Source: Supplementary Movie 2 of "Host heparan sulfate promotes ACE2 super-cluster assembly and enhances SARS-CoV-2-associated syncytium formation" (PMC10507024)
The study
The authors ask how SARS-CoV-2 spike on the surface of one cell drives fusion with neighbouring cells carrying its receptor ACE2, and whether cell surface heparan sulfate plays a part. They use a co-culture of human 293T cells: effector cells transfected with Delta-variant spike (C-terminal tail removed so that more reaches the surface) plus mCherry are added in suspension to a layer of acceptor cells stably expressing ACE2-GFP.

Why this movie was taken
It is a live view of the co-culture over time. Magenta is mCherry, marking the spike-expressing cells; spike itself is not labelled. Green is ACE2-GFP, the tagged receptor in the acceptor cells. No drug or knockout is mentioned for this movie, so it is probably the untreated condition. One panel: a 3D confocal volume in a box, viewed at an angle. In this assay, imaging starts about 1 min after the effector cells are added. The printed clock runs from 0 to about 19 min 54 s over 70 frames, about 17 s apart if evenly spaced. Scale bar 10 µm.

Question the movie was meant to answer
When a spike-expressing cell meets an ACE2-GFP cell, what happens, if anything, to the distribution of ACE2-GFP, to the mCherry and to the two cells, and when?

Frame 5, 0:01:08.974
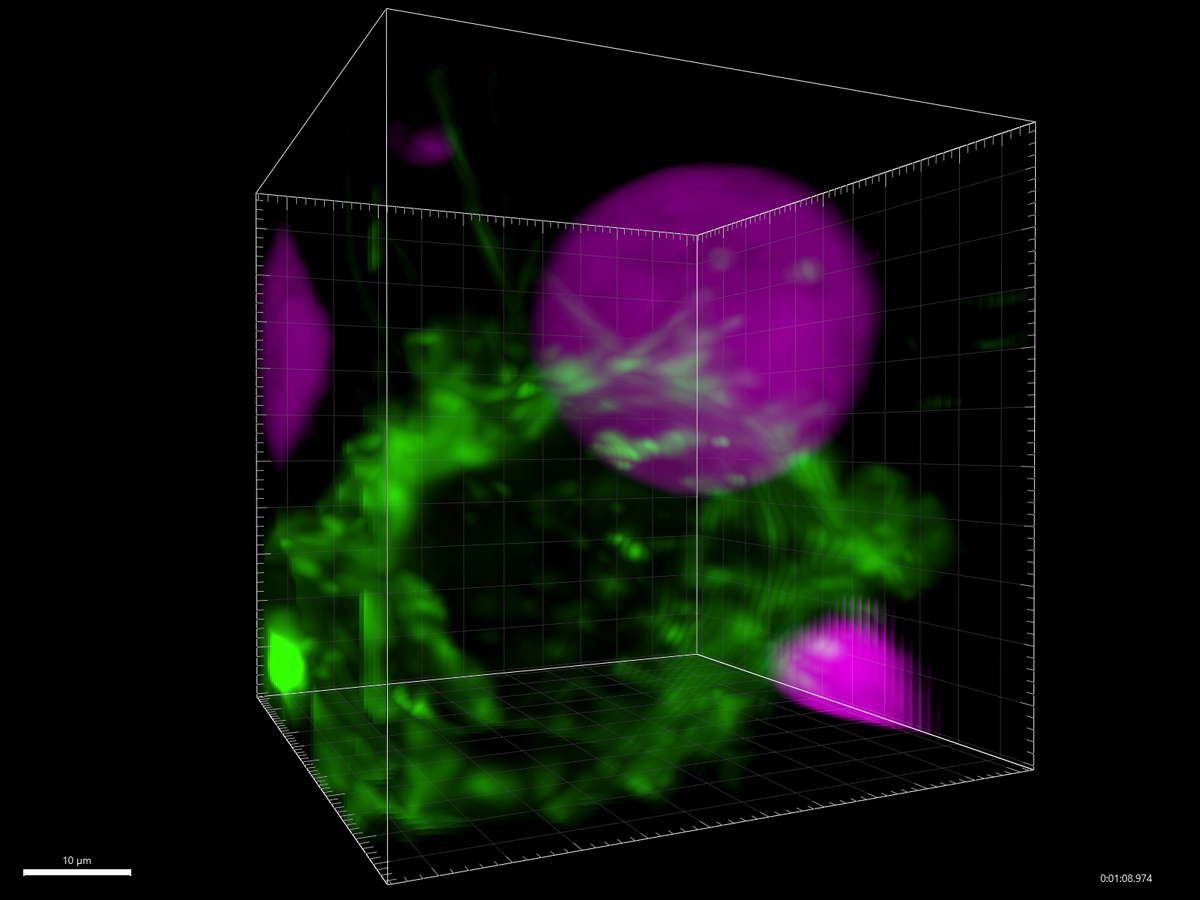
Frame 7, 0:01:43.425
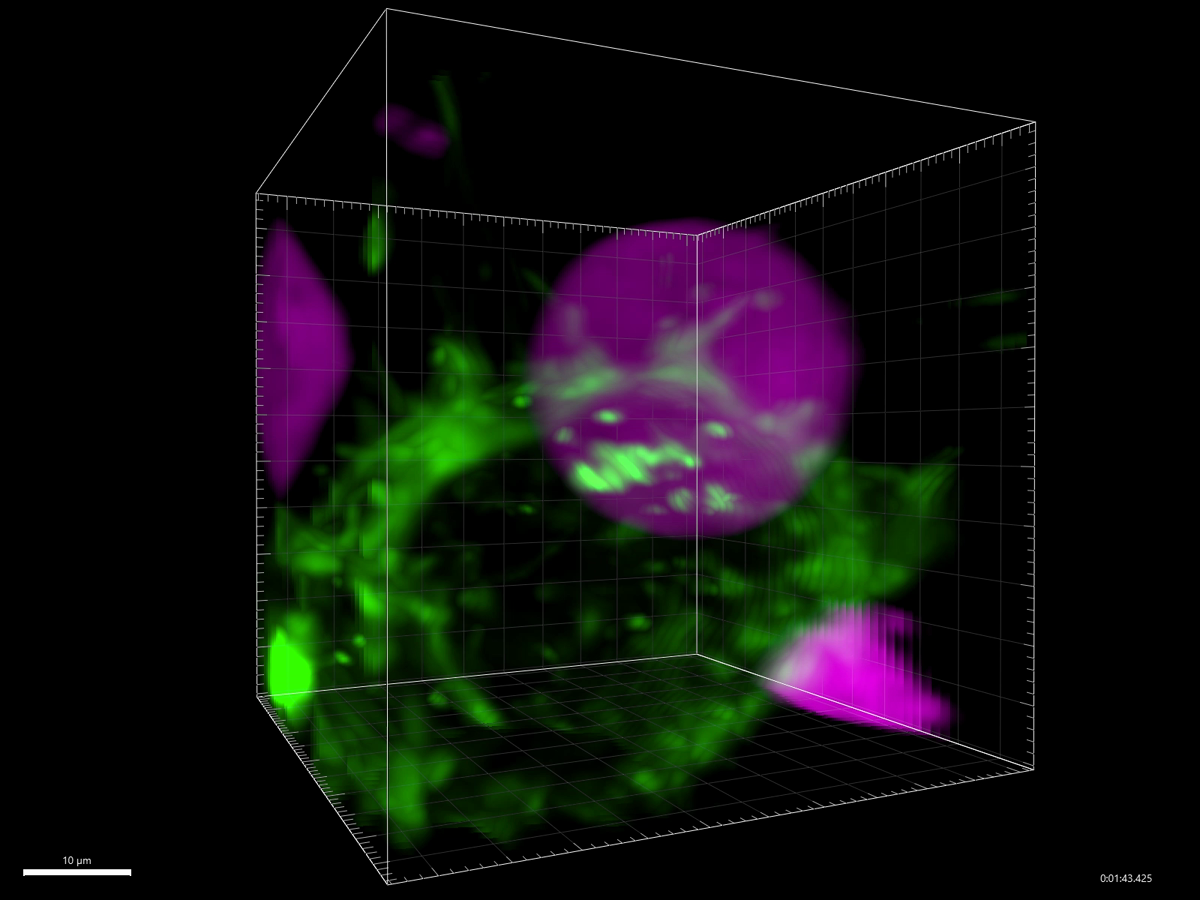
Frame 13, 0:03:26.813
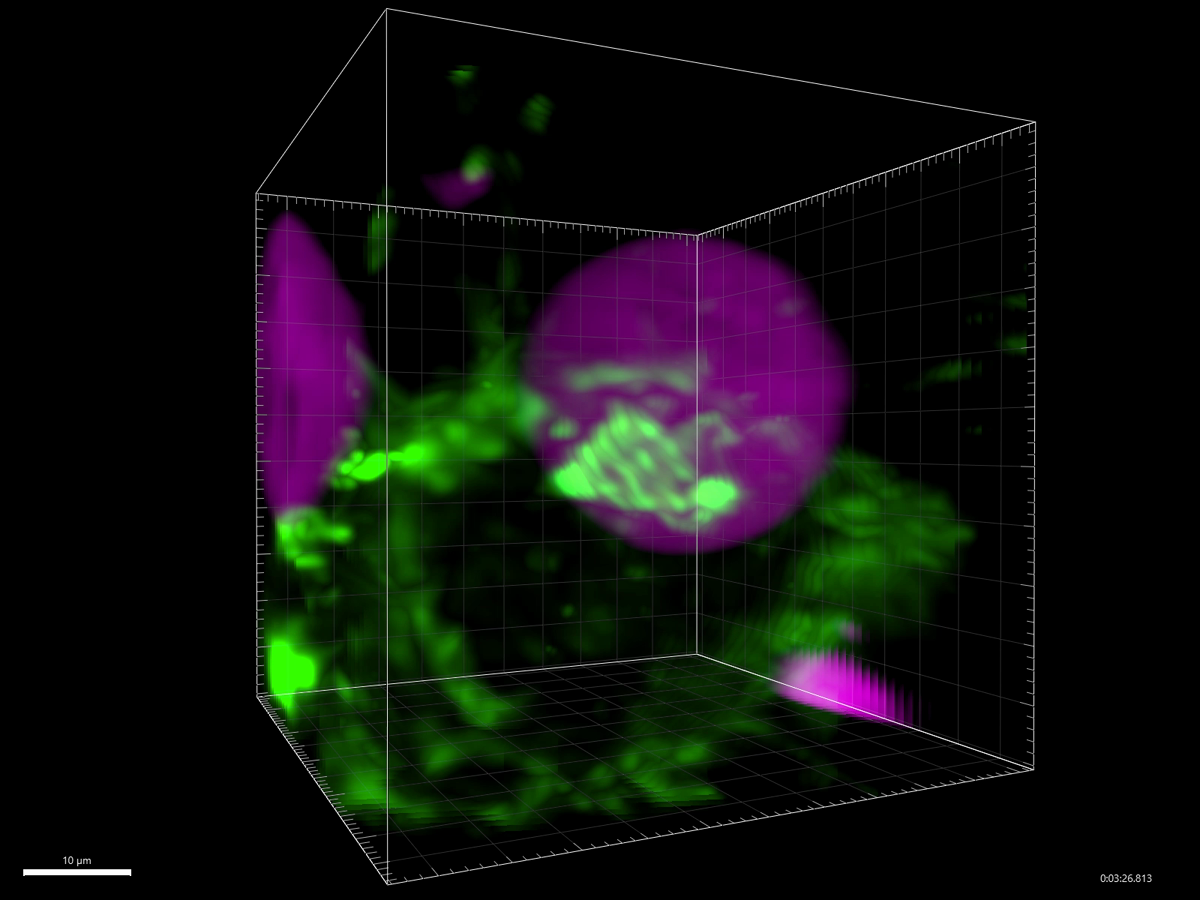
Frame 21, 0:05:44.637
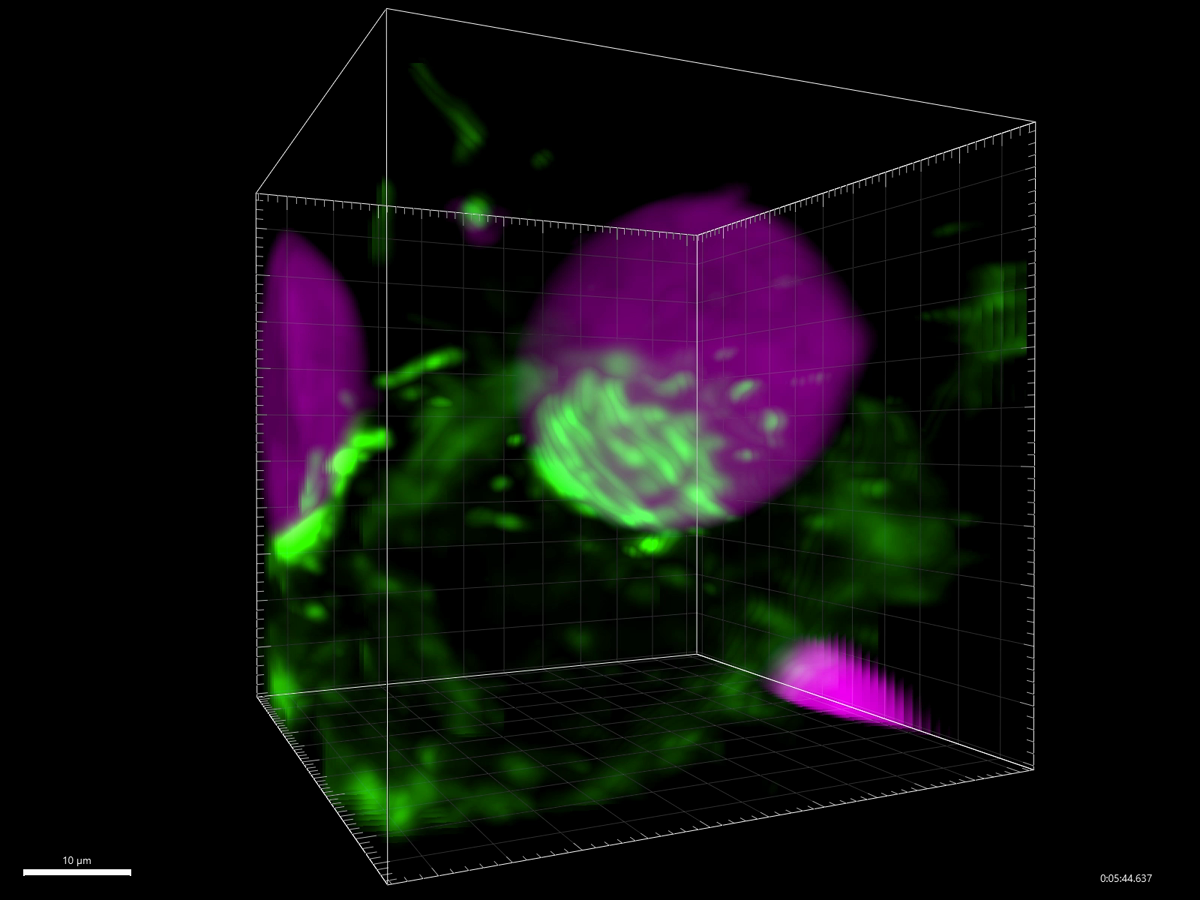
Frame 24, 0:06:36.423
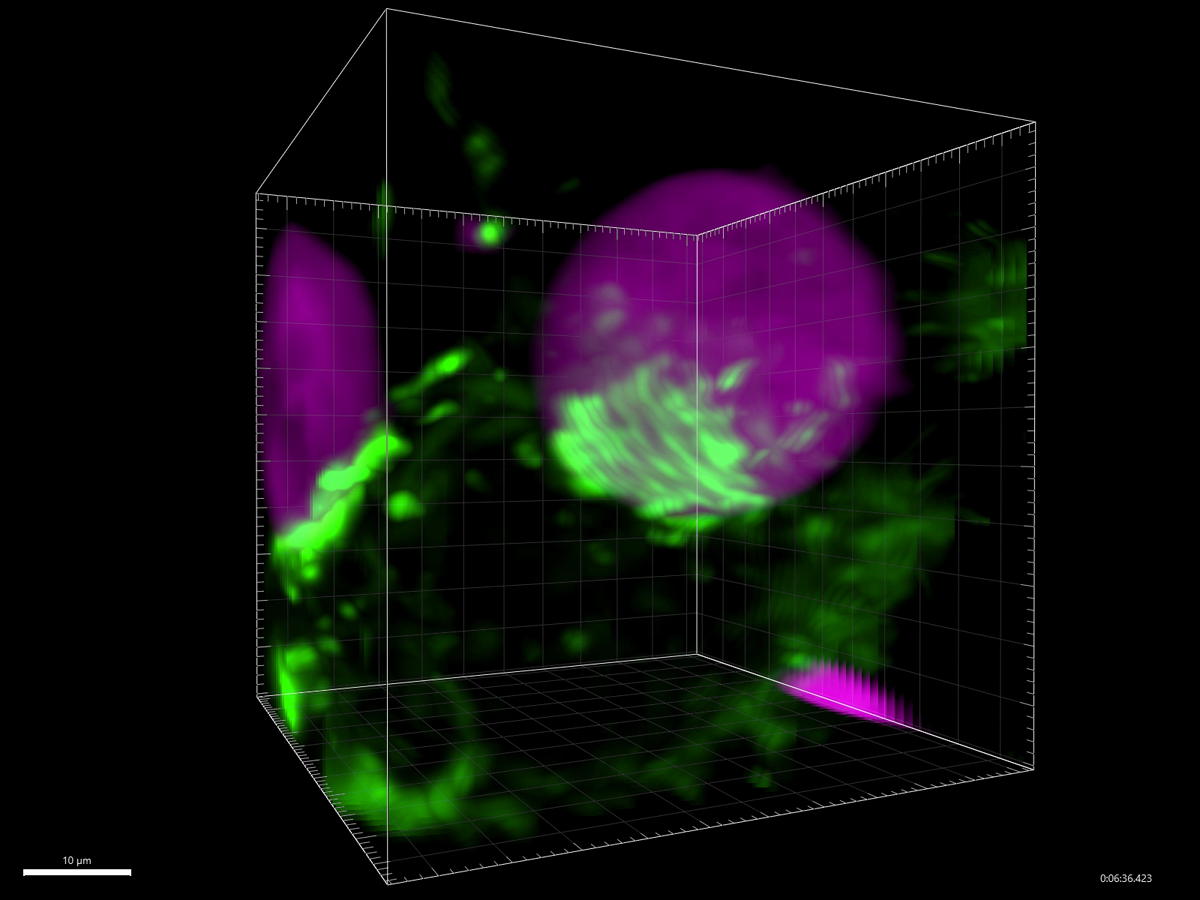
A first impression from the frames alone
ACE2 gathers into micrometre-scale super-clusters that merge into one sheet well before any cytoplasm is shared. Frames show a row of separate ACE2-GFP clusters at about 1:09-1:43. They merge into a sheet by about 2:35 and spread into a cup 20-odd µm across by about 5:30, with mCherry still fully confined. The third effector repeats the cluster-to-band sequence from about 2:20. Free receptor would not normally hold such a steep density step, so inference: multivalent spike-ACE2 binding, perhaps aided by a surface co-receptor such as heparan sulfate, cross-links receptor into a growing assembly. This suggests large receptor assembly is an organised stage before fusion, not a by-product of open pores.

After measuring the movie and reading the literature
Receptors gather into a sheet before cells fuse
At two of three contacts in this movie, the coronavirus receptor ACE2 gathers into clumps that grow into a bright patch, and at the one contact where timing could be tested this began about five and a half minutes before any detectable cell contents crossed, as the source paper already reports.

The tests that would establish cause are missing from this movie: neither spike, heparan sulfate nor general membrane is labelled, and there is no spike-less or fusion-dead effector. The other movie has no ACE2 label. One count also runs against generality: of three mCherry cells abutting the acceptor, two gather a bright ACE2 patch and one does not.

At the main contact the first reader saw correctly. Small patches appear at 0:52-1:09 and their area grows from 5 to 108 um2 by frame 16 and 133 um2 by frame 24. In the effector outline they become essentially one object at 3:10-3:45, later than the stated 2:35. This depends on display: a fixed box already counts one dominant object at frames 6-8, and a strict threshold never gives one. Stripes inside the sheet are not reliable substructure. The axis is near 20 um by the printed bar. The third effector shows new growth from 2:35, above its own starting value only from about frame 15.

mCherry rises first at frame 25 (6:54) beside the main contact and in the acceptor centre, at frame 26 near the third contact and frame 27 at the base. So gathering leads detectable mixing by about 5.7-6 min, at the one contact that can be timed. Meanwhile contact signal rises 16-fold as other acceptor surfaces lose over half and total green falls 17%, suggesting redistribution; rendered brightness is uncalibrated.

That spike traps ACE2 is strongly supported by the paper's own tests: slow recovery after bleaching, spike co-accumulation, block by soluble RBD, and smaller clusters without heparan sulfate. Tight parallel membranes need spike. RBD-only spike, which does not fuse cells, also clusters with ACE2, so pores are not needed. Heparan sulfate is a helper, not a requirement: spike alone clusters ACE2 on a bilayer, and linker-mutant clusters reach wild-type size late. That clustering causes fusion is 'presumed' by the authors, who leave the geometry open. I therefore call the interpretation partly supported.

None of this is new. The paper's title names ACE2 super-cluster assembly; Fig 4d is this very movie, with arrowheads on both clustering contacts and first leak at 414 s, matching frame 25. The text says clustering always precedes mCherry entry, and the Fig 6b legend mentions depletion. The finding is real and is the source paper's central result, so its interest as a discovery is low.

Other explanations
1) By-product of pores already open, 5%. For: pores too small or brief for mCherry would be missed; only one contact could be timed. Against: a lead of about 5.7-6 min, and RBD-only spike, which does not fuse cells, still clusters with ACE2 in PMC8104966.
2) Membrane folding or ruffles seen edge-on, 4% as main cause. For: ruffle streaks in frames 1-4; no membrane dye. Against: dimming elsewhere, RBD block (Fig 5d), long flat parallel membranes by EM only with spike (Fig 4f; Supp Fig 4f).
3) Rendering, saturation or focus, 1%. For: stripes and threshold-dependent merging. Against: area grows at thresholds 110 and 150 and broadly at 190, at two contacts; the paper's surface rendering agrees.
4) Spike already clustered on the effector templates ACE2: a variant of the main account, not separable here because spike is unlabelled. Against: spike puncta are uniform before contact and ACE2-GS reduces spike super-clusters (Supp Fig 5a).

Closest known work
PMC10507024 (source, opened): same movie, same claim, same mechanism. Left as new: only an area curve, a merging time nearer 3:10-3:45, and a count of 2 of 3 contacts.
PMC8104966 (eLife 2021, passages read): nearest independent paper; ACE2-spike clusters at synapse-like contacts precede pores in U2OS cells, and RBD-only spike clusters without fusing. Differs: spike clusters at ACE2 protrusions, no large ACE2 sheet or heparan sulfate in the passages read.
PMC10081376 (preprint of the source, abstract seen, not opened): same claim.

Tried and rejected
Stripes as real subclusters: constant direction but unstable period, Fourier peaks near the filter limit. Right-hand neighbour as bleaching reference: background only (about 4), so bleaching is argued against only by the opposite trends within the image. Thresholds 110 and 190 besides 150: growth holds, single-object merging does not at 190. Second effector as a further repeat: no sheet. Third contact's own mCherry onset: frame 26, after the main contact, so not attributable to it. Movie 1 as a control: no ACE2 label.

